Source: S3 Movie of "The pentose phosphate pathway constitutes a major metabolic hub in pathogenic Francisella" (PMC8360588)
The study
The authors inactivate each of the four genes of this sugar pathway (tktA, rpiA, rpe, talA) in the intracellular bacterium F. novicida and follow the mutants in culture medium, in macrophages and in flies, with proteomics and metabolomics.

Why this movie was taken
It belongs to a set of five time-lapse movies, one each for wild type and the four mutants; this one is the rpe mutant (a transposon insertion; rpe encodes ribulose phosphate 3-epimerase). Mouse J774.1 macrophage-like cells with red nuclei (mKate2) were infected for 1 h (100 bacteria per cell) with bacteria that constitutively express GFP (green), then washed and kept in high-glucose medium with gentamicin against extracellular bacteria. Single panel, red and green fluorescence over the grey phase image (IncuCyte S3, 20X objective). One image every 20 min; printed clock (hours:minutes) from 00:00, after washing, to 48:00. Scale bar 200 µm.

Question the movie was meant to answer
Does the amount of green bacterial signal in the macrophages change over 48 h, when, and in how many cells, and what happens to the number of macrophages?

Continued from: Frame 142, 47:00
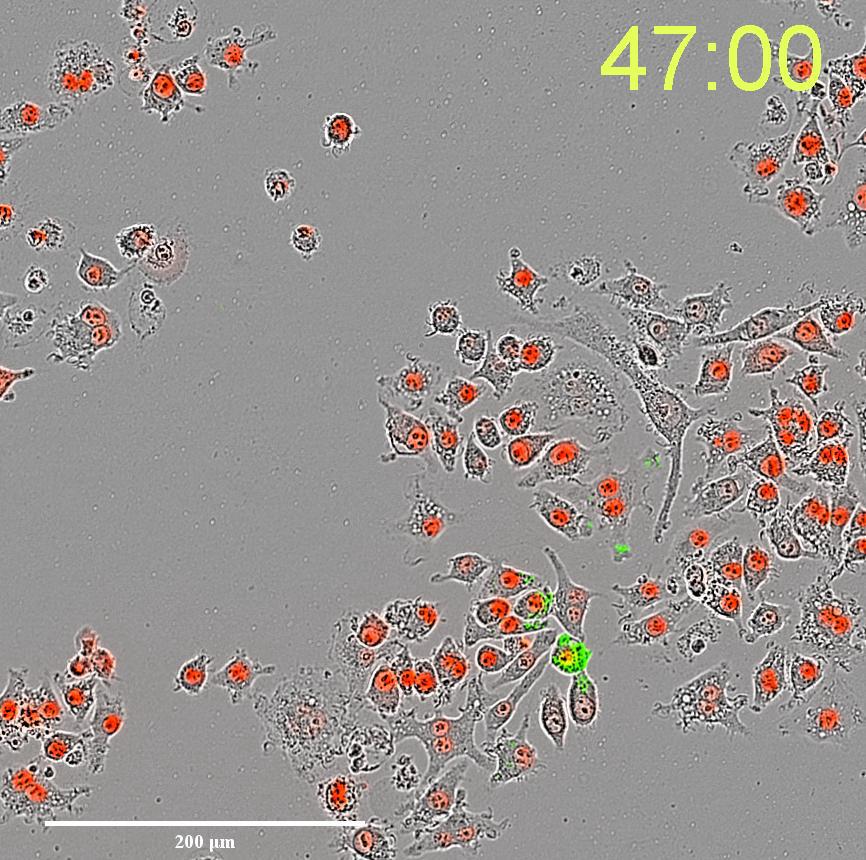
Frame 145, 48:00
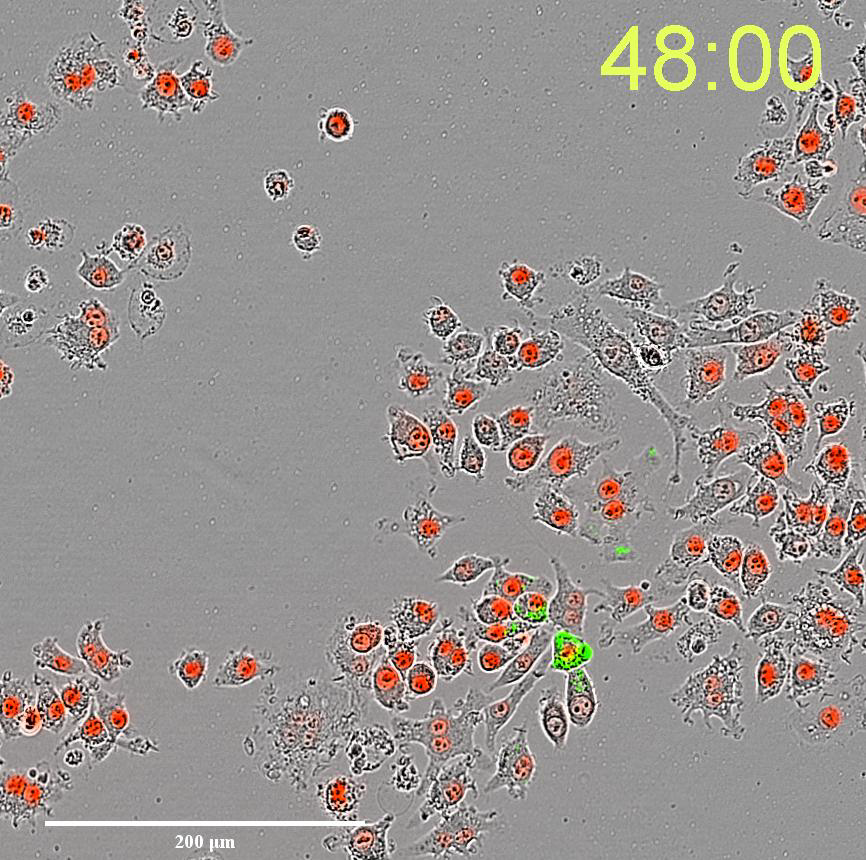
The *rpe* mutant ends the movie still confined to one small focus, and its heavily loaded host survives. That macrophage is round and lumpy until 47:20, then becomes angular and pulls against its neighbours by 48:00, with mKate2 still nuclear. It neither divided nor lysed, so the rounding was at least partly reversible. The touching macrophage above gains denser GFP around its nucleus, and the one below stays speckled, fitting local growth after probable seeding. The binucleate macrophage is little changed.

The ballooned cell in the left group loses its diffuse mKate2 and persists as a pale ghost with a faint nuclear remnant, confirming lytic death without visible GFP. The mKate2-positive bodies at lower left spread into nucleated cells, so division, not fragmentation, produced them.

Over 48 h, macrophages roughly tripled, with edge traffic contributing, while late bacterial growth reached only a handful. In the study's wild-type movie, GFP climbs from about 12:00 and ends covering roughly 16 times more area, still in local clusters. Rpe loss thus goes with strongly delayed and limited, not abolished, intracellular growth. Attributing this to *rpe* needs complementation, and why bacteria in this lineage finally grew, perhaps by reversion, adaptation or a permissive host, is unknown.

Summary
*Francisella* normally escapes the phagosome and multiplies in the macrophage cytosol, using host nutrients. In this *rpe* mutant, the epimerase step linking pentoses to glycolytic sugars is disrupted, and for about 38 h the bacteria persist without visible growth. GFP specks begin in a few of about 40 macrophages and stay in the same lineages: one GFP-carrying cell divides at 08:00, and a daughter still speckled at 21:40 divides again at 22:20. Another macrophage keeps a single speck from 18:40 to 29:20. Between 29:40 and 35:40 almost nothing is detectable.

The macrophages meanwhile spread, crawl and divide, reaching roughly 90-95 by 21:20 and 130-140 by 37:20. Deaths then increasingly offset divisions, mostly in cells without visible GFP.

At 36:00 specks appear in an elongated macrophage, itself a daughter of the 22:20 division. Summed GFP rises from about 39:00, about eightfold between 42:00 and 45:00, then more slowly, so bacteria multiplied and were not merely concentrated by host contraction. Macrophages that touch this host become positive from 40:40, which fits seeding by contact, but no crossing is resolved. By 48:00 the loaded host is still unlysed, and detectable infection remains in a small neighbourhood.

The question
Yes, but late and locally. Bacterial GFP is minimal at 00:00, remains as rare specks through 29:20, is almost undetectable until 36:00, and rises clearly after about 40:00. At 48:00 it is strong in one macrophage and weaker in a handful of others, including the binucleate cell, among well over 100. Macrophages roughly triple by 37:20, then plateau; edge traffic and a field shift between 45:00 and 46:40 make counts approximate.

The wild-type movie, measured the same way, rises from about 12:00 and ends with about 16 times more GFP area, so growth of the mutant is delayed by roughly 30 h and restricted. These are single fields, dim bacteria escape detection, display scaling may differ, and residual gentamicin might restrain bacteria. Linking the restriction to *rpe* still needs complementation.

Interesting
1. The late focus arises in a host whose ancestors carried GFP from 00:00, so long, low-level persistence through host divisions probably preceded growth. The *rpiA* mutant movie also ends with GFP concentrated in one giant macrophage and specks beside it, while the *tktA* mutant shows almost none, so a late local breakthrough is not unique to this field. A suppressor mutation, delayed adaptation or a permissive host could explain it; I cannot choose. Contact-dependent transfer, known for *Francisella* between live macrophages (PMC4786427, PMC6499538), is moderately supported. Recover and sequence these bacteria, re-infect fresh cells, and image at higher resolution with membrane-labelled donor macrophages.

2. Binucleate macrophages arise by failed cytokinesis (28:20-30:00), and some divide again into several bodies (36:00-36:20, 38:40). I am fairly confident of this; centrosome amplification is a guess. Multinucleate cells are also common in the *tktA* mutant movie, where GFP is almost absent, so bacterial growth is not needed for them. Uninfected controls with tubulin and centrosome labels would show whether this belongs to the line.

3. Late deaths, clearest in the left group at 43:40-48:00, include condensing cells and pale ghosts without visible GFP. Ghosts and condensed cells also appear in the nearly GFP-free *tktA* movie, so culture ageing or crowding seems likelier than bacterial growth, but inflammasome responses to a few undetected bacteria remain possible. My confidence about the cause is low. Test uninfected and medium-refreshed cultures, propidium iodide uptake, caspase reporters and AIM2-deficient cells.

